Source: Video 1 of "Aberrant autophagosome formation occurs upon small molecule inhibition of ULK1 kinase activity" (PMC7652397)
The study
The authors use small-molecule inhibitors and a kinase-dead mutant to ask what the kinase activity of ULK1 does during autophagy, the process in which double-membrane autophagosomes enclose cell contents for delivery to lysosomes.

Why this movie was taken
It is the control (no ULK1 inhibitor; DMSO vehicle) for a matching movie with the ULK1 inhibitor MRT68921. Mouse embryonic fibroblasts (per the methods, ULK1/2 double-knockout cells re-expressing Flag-ULK1) were placed in EBSS, an amino acid starvation medium used to induce autophagy, and filmed immediately. Three stacked panels show the same field: top, mCherry-DFCP1 (red), a PI3P-binding marker of the omegasome, the cradle for forming autophagosomes, also known to localise to Golgi-derived membranes under basal conditions; middle, GFP-LC3 (green), an autophagosome marker; bottom, merged. Wide-field microscopy, one image per minute for 60 min; clock in minutes at bottom right. No scale bar is visible in the frames shown.

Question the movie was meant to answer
During starvation without inhibitor, how do the DFCP1 and LC3 signals change in distribution over time, and how do they relate to each other in space, duration and movement?

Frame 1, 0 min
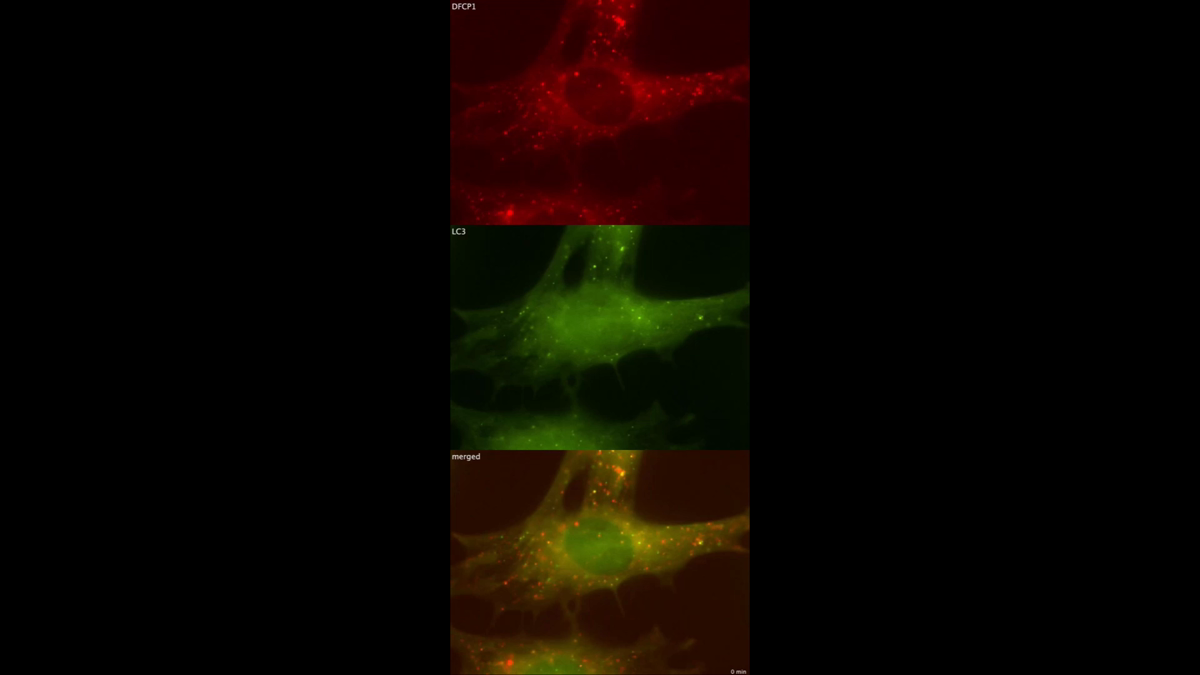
This mouse fibroblast is just entering amino acid starvation, with its autophagy machinery still close to its basal state. In other work, amino acid loss relieves mTORC1's restraint on ULK1. The ULK1 complex then helps activate the lipid kinase VPS34, which makes PI3P on ER-associated membrane. DFCP1 binds that PI3P and marks the omegasome, where a phagophore grows and soluble LC3 is coupled to lipid. The closed autophagosome leaves and eventually fuses with lysosomes. Without inhibitor, this cell supplies the reference for how long DFCP1 and LC3 share a site when ULK1 can signal.

At 0 min most LC3 is still a diffuse pool filling cytoplasm and nucleus, as expected for largely unlipidated protein. The scattered small LC3 puncta are probably autophagosomes or their precursors from basal turnover, or from the first moments of starvation. About half of them already sit on or touch a DFCP1 spot, far more than chance alignment would give, so some phagophores may already be growing. DFCP1 marks many more puncta through the cytoplasm and processes, and roughly two thirds of these lack matching LC3. DFCP1 spots alone therefore cannot be counted as omegasomes, since some probably reflect its basal association with Golgi-derived membranes. The informative event will be a DFCP1 site that gains LC3, and how long both then persist.

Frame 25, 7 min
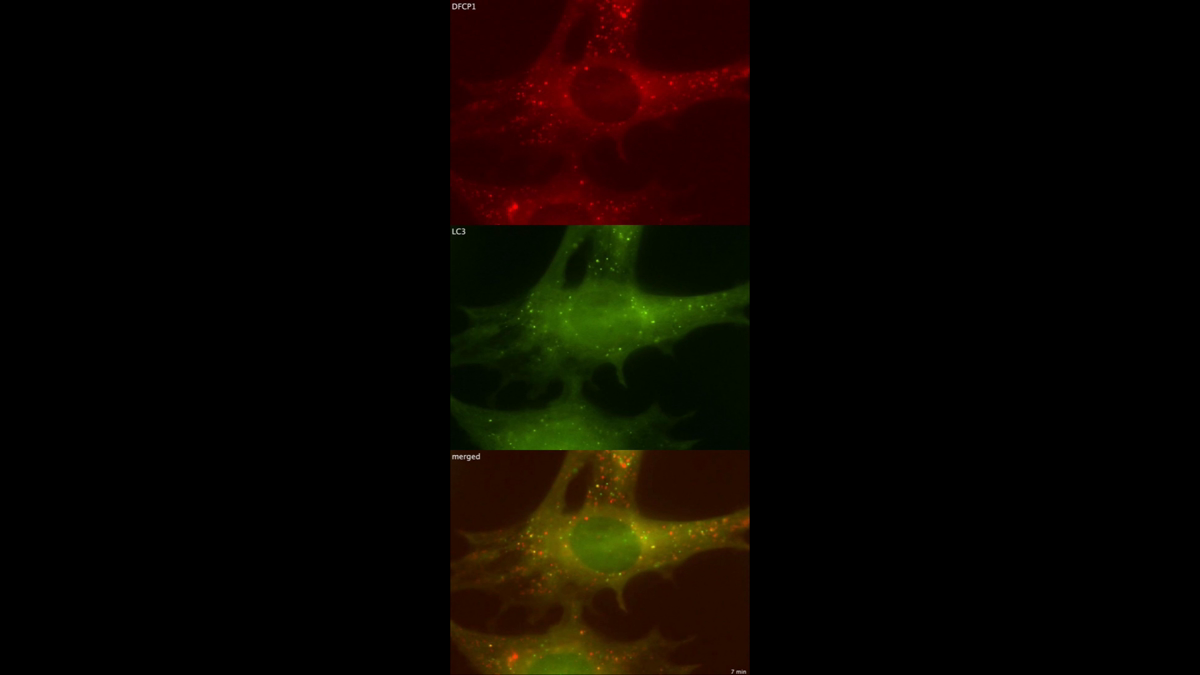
The fibroblast is now putting more LC3 onto membranes beside its nucleus, as expected if starvation signalling is starting autophagosome formation. The cell's total of LC3 puncta rises by only about a fifth in the first minute and then holds, but by 7 min the punctate LC3 signal along both ends of the nucleus has grown clearly. Local formation would do this, and so would gathering of existing autophagosomes. A large diffuse LC3 pool remains, so only part of the protein has probably been lipidated. Focus may account for some spots, since the DFCP1 puncta lying over the nucleus at 0 min are largely gone.

DFCP1 changes less: it already had many puncta and keeps them, with shifting positions. Many LC3 puncta coincide with or sit beside DFCP1 in the merge, consistent with phagophores growing on omegasomes, but many spots carry only one marker. LC3-only spots could be autophagosomes that have left their omegasome. The large DFCP1 cluster in the neighbouring cell persists without comparable LC3, so it is probably a basal membrane pool, perhaps Golgi-derived, rather than an active omegasome.

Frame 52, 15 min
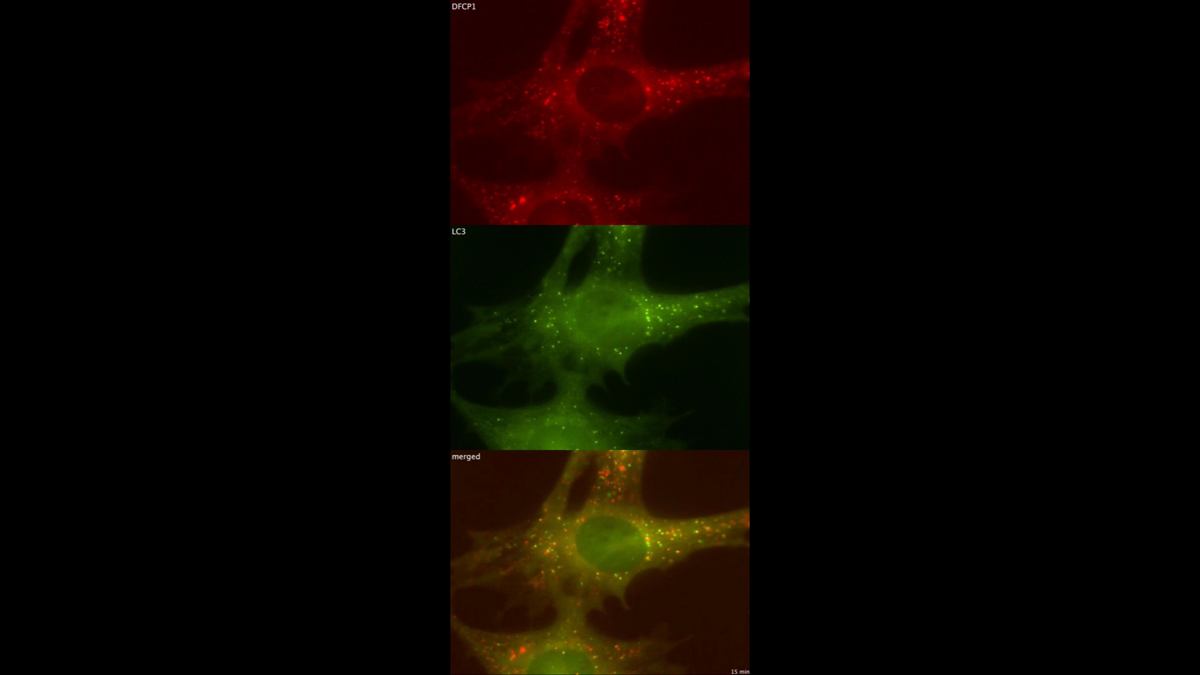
The starved fibroblast is now concentrating LC3-positive membranes at one edge of its nucleus, facing the adjoining process. Punctate LC3 there roughly doubles between 7 and 15 min, while the cell's total of LC3 puncta grows only slightly. The cell may be forming autophagosomes at this edge or collecting them there. The diffuse LC3 pool over the nucleus dims by about a tenth since 5 min, which fits its transfer onto membranes, though bleaching could contribute.

The same edge gives the best candidate so far for active omegasomes. DFCP1 brightens there by about 9 min, peaks near 13 min, then eases by about a quarter as it resolves into smaller spots by 15 min, while LC3 puncta persist and multiply. Over the same minutes punctate DFCP1 along the opposite nuclear margin falls by about half, so the probe is redistributing rather than rising throughout the cell. Local PI3P production supporting several phagophores would produce the rise at the busy edge. LC3 was already present there at 7 min, however, and crowded spots sampled once a minute cannot show that one site passed through the whole sequence.

Elsewhere many DFCP1 puncta still lack LC3. The neighbour's large cluster shifts and resolves into separate, smaller bodies without gaining comparable LC3, supporting a basal pool.

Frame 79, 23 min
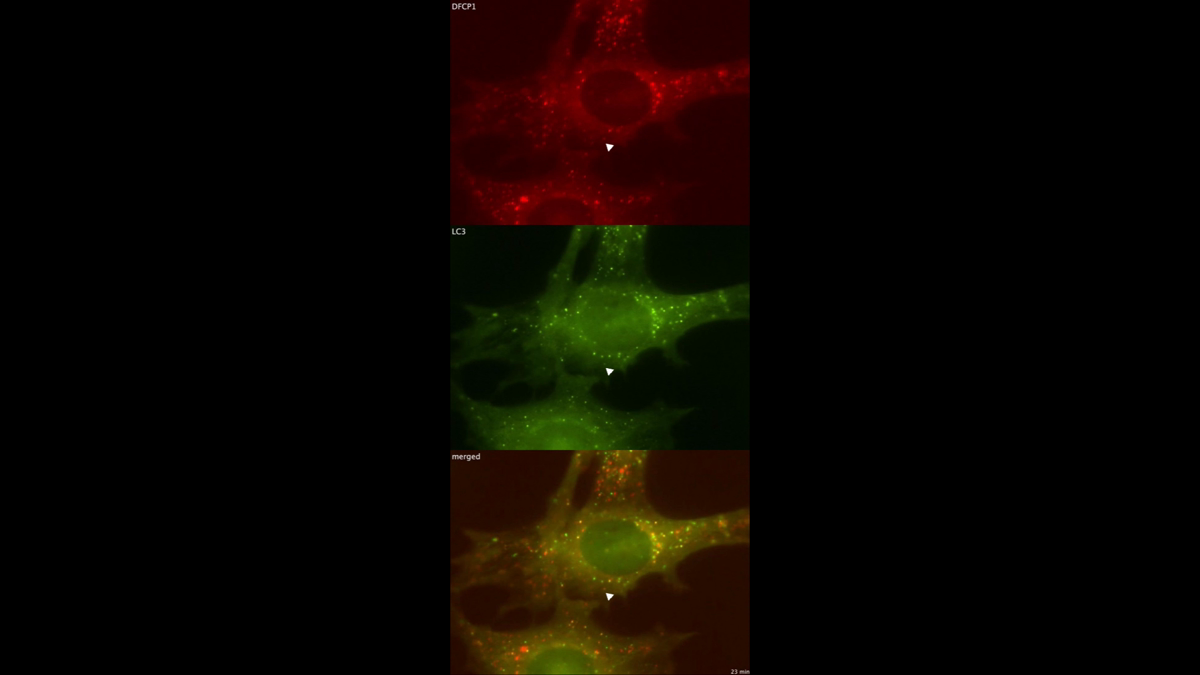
The fibroblast is strengthening autophagosome formation at its busy nuclear edge, and LC3 puncta begin to increase elsewhere too. At the busy edge a compact DFCP1 cluster overlaps LC3 by 16-18 min, and by 20-23 min the two markers spread into a string of smaller spots along the nuclear margin, many coincident or touching. The DFCP1 signal climbs by about half to its highest so far at 23 min. Continued PI3P production supporting further phagophores would explain this, although existing structures could simply have moved apart. The site stays active beyond the slight DFCP1 dip near 15 min, probably through overlapping rounds of formation.

Along the opposite nuclear margin punctate LC3 more than doubles from 15 to 23 min, and puncta also become more numerous in the process above the nucleus and in the neighbouring cell. Formation therefore probably exceeds clearance, rather than the two being balanced. In the process above, the large DFCP1 body of the first minutes has broken into smaller ones. Many DFCP1 spots there lack LC3, more often than at the busy edge, which fits a partly separate, perhaps Golgi-derived pool. The authors' arrowhead, present by 22 min, points out a site beneath the nucleus, where at 23 min a faint DFCP1 spot appears at its tip with barely detectable LC3.

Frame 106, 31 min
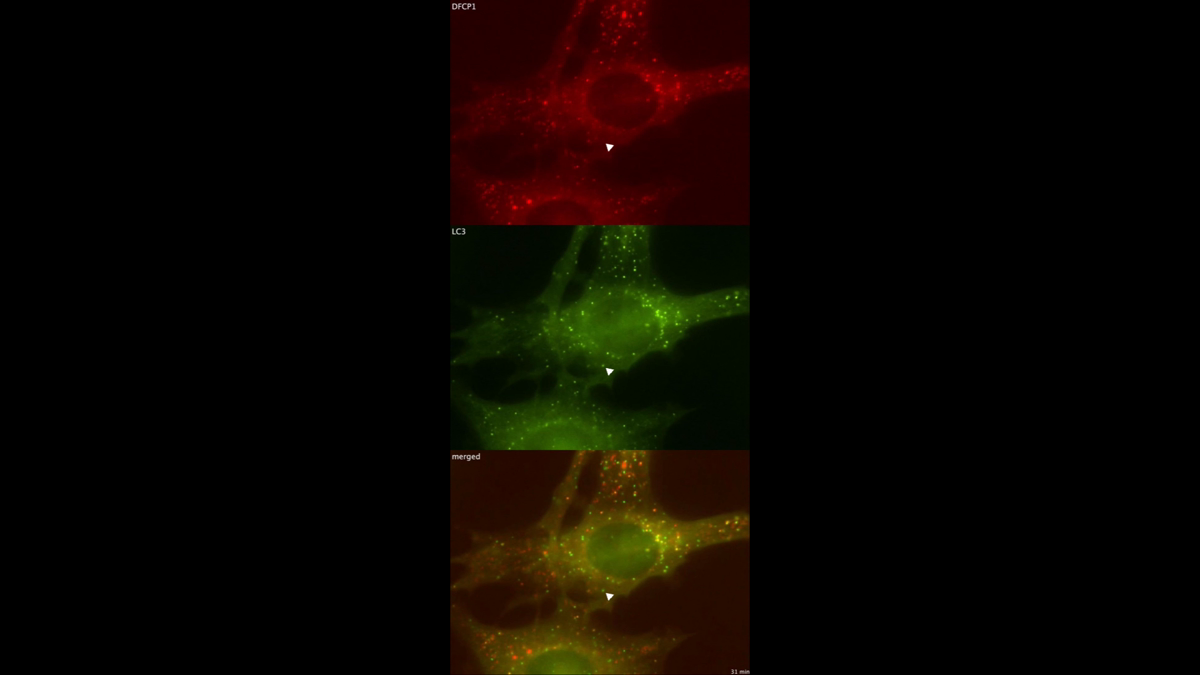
The cell now shows its clearest autophagosome-forming sequence: a short-lived DFCP1 site gains LC3, then loses DFCP1 while LC3 stays. At the arrowhead beneath the nucleus, a faint DFCP1 spot at 23 min is distinct at 24 min, when LC3 is already bright at the same place. DFCP1 peaks at 25 min, is about half that at 27 min and is no longer detectable by 28 min. The LC3 punctum moves with it and remains near full brightness from 25 to 30 min, dimming somewhat by 31 min. Focus drift should have dimmed both markers at 28 min, so local PI3P was probably lost as the phagophore matured. The five or so minutes of DFCP1 match the average omegasome lifetime of about 330 s measured in starved U2OS cells [PMC10329651]. One image per minute is too slow to show which marker arrives first, as LC3 follows DFCP1 within seconds there.

Beside the nucleus, the DFCP1 string peaks around 23-24 min and falls by about half by 28 min as it breaks into scattered spots, while LC3 puncta become larger and brighter. This repeats the arrowed sequence at a crowded site. The cell's total of LC3 puncta rises by about a quarter over these minutes, so formation still outpaces clearance or clearance has slowed.

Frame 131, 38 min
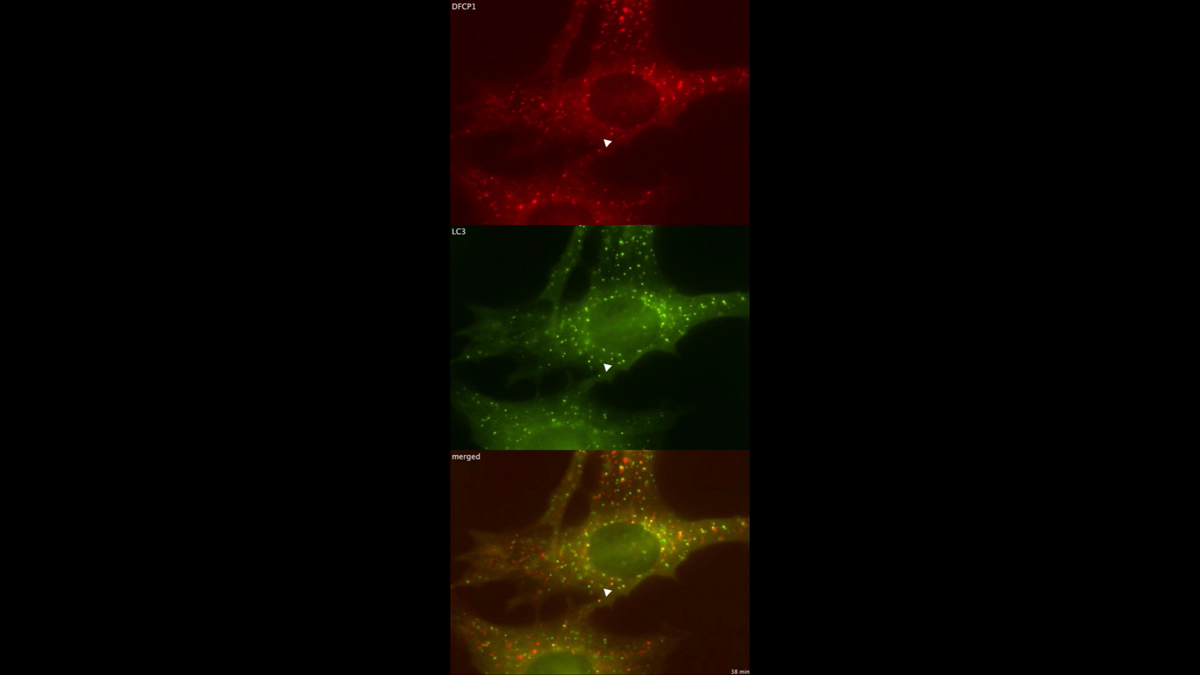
The fibroblast is now making or gathering autophagosomes around much of its nucleus rather than mainly on one side. Punctate LC3 along the opposite margin roughly doubles from 31 to 38 min, and puncta also become more evident along the lower margin. Several carry DFCP1, as expected if new omegasomes are forming there; transport from the crowded side or a shift in focus could add to this. On the original side, the compact LC3 cluster spreads into a more dispersed set of puncta without losing LC3. DFCP1 gathers again at the base of the adjoining process, as a hazy patch by 35-36 min and brighter spots by 38 min, only partly matched by LC3.

At the arrowhead, the LC3 punctum can be followed each minute, drifting only slightly, until about 37 min without clear DFCP1. That is roughly ten minutes after the DFCP1 spot was lost, and the punctum is as bright at 35-37 min as while DFCP1 was present. This is what an autophagosome retained near its birthplace after its omegasome ended would look like, although one-minute sampling cannot fully exclude replacement by another punctum.

DFCP1 bodies in the process above the nucleus persist, though smaller than at the start.

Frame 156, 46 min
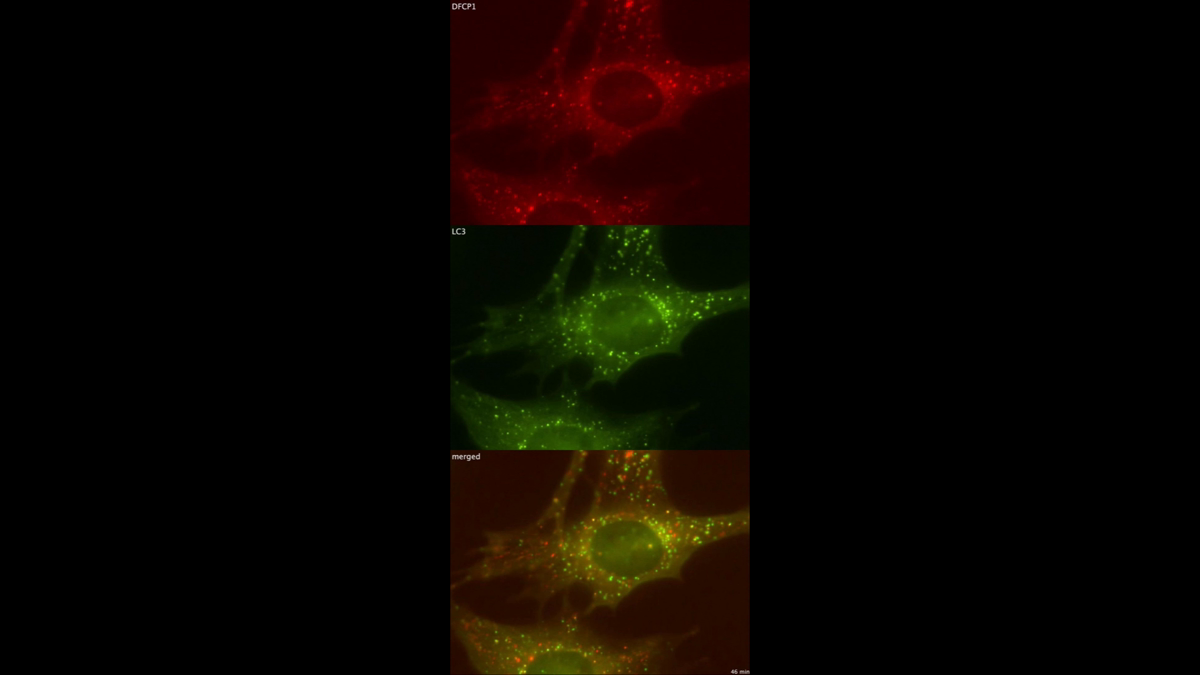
The fibroblast now holds a large autophagosome population around its whole nucleus, while its DFCP1 sites are about as numerous as at the start. By 41-44 min LC3 puncta are crowded along the nuclear edge facing the adjoining process and plentiful at the opposite and lower margins. The steep rise in their total has largely levelled off since about 40 min. New formation would explain the crowding, but so would autophagosomes gathering near the nucleus, where most are found in glucose-starved mouse fibroblasts [PMC8119952], or slower clearance.

At the busy edge the two markers separate. About a third of the LC3 area carries DFCP1 at 38-41 min, but under a tenth does by 46 min, as DFCP1 weakens there while LC3 stays. DFCP1 at the base of the process remains bright beside it. This repeats the earlier pattern of a brief PI3P signal and longer-lasting LC3, although only some spots ever overlapped.

Over the nucleus a new site appears. DFCP1 becomes distinct there at 45 min with weak LC3, and by 46 min both are bright. An omegasome is probably forming on ER above, below or folded into the nucleus, although movement into focus could also make both appear. DFCP1 bodies in the process above the nucleus endure, many still without LC3.

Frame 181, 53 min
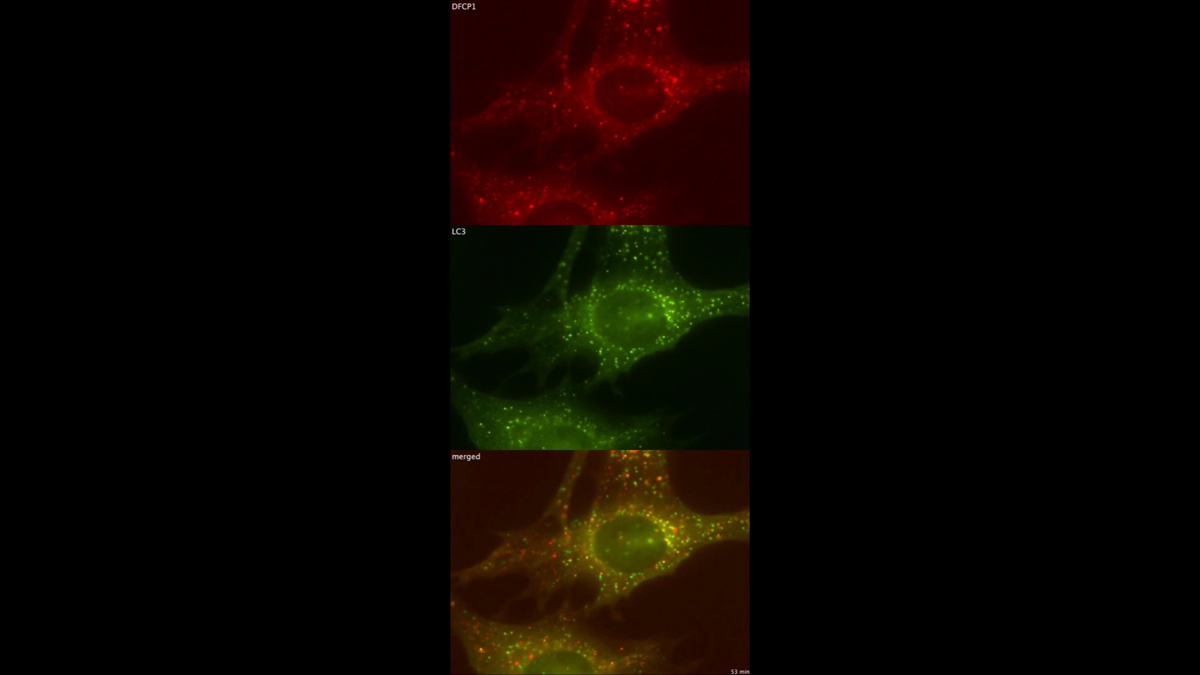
The fibroblast is still starting new rounds at its busiest autophagosome site rather than adding clearly to its total. At the nuclear edge facing the adjoining process, DFCP1 was low at 46 min. It brightens again from about 50 min, doubles by 52-53 min, and then covers about half of the LC3 area there instead of under a tenth. Renewed PI3P production would explain this, though DFCP1 membranes moving in could too. LC3 puncta keep rearranging around the whole nucleus with little net rise, so formation and clearance may now be roughly matched.

The site over the nucleus repeats the arrowed sequence. DFCP1 peaks at 47 min, halves by 49 min and is faint by 50-51 min, about six minutes after it appeared. LC3 reaches its plateau by 46 min and holds it through 53 min in the same slowly moving spot. Focus loss alone should have dimmed both, so PI3P and DFCP1 probably left a maturing autophagosome. A weak DFCP1 signal flickers back there at 53 min, so some contact with PI3P-bearing membrane may remain; chromatic focus differences are also possible. DFCP1 bodies in the process above the nucleus still persist.

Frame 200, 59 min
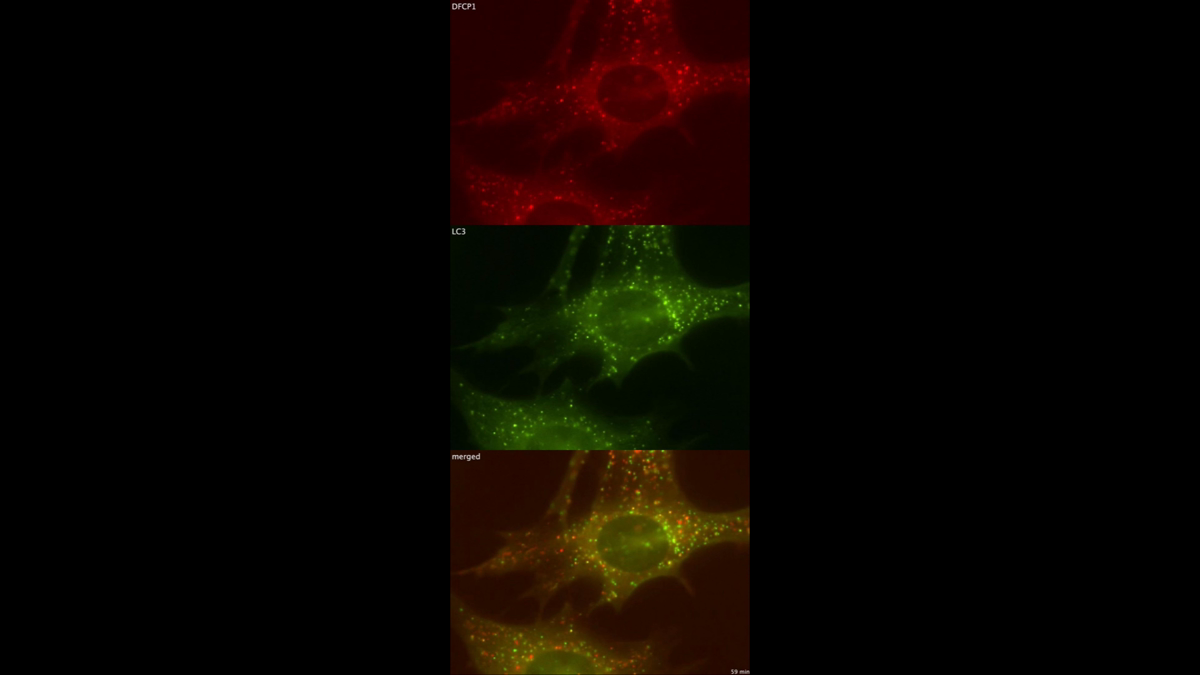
The fibroblast ends the hour with its busiest autophagosome site passing from a DFCP1-rich to an LC3-dominated state again. At the nuclear edge facing the adjoining process, about half of the LC3 area carries DFCP1 at 53-54 min, but only about a quarter by 56-59 min, when the DFCP1 signal has nearly halved and LC3 is undiminished. Most DFCP1 spots left at the edge still lie on LC3, while other DFCP1 spots gather farther out at the base of the process. PI3P loss from maturing phagophores would explain this, though some DFCP1 membrane could also have moved outward.

LC3 puncta show no clear net loss around the rest of the nucleus, so formation and clearance may still be roughly matched; the cell's lower margin changes shape, which moves some puncta. Over the nucleus, the LC3 spot keeps its brightness to 59 min, about nine minutes after its DFCP1 faded, apart from weak DFCP1 close by at 57-58 min.

Across this control, DFCP1 sites at the nucleus come and go within minutes and LC3 outlasts them wherever one site can be followed. The large DFCP1 bodies above the nucleus have become smaller, and most DFCP1 spots there still lack LC3.

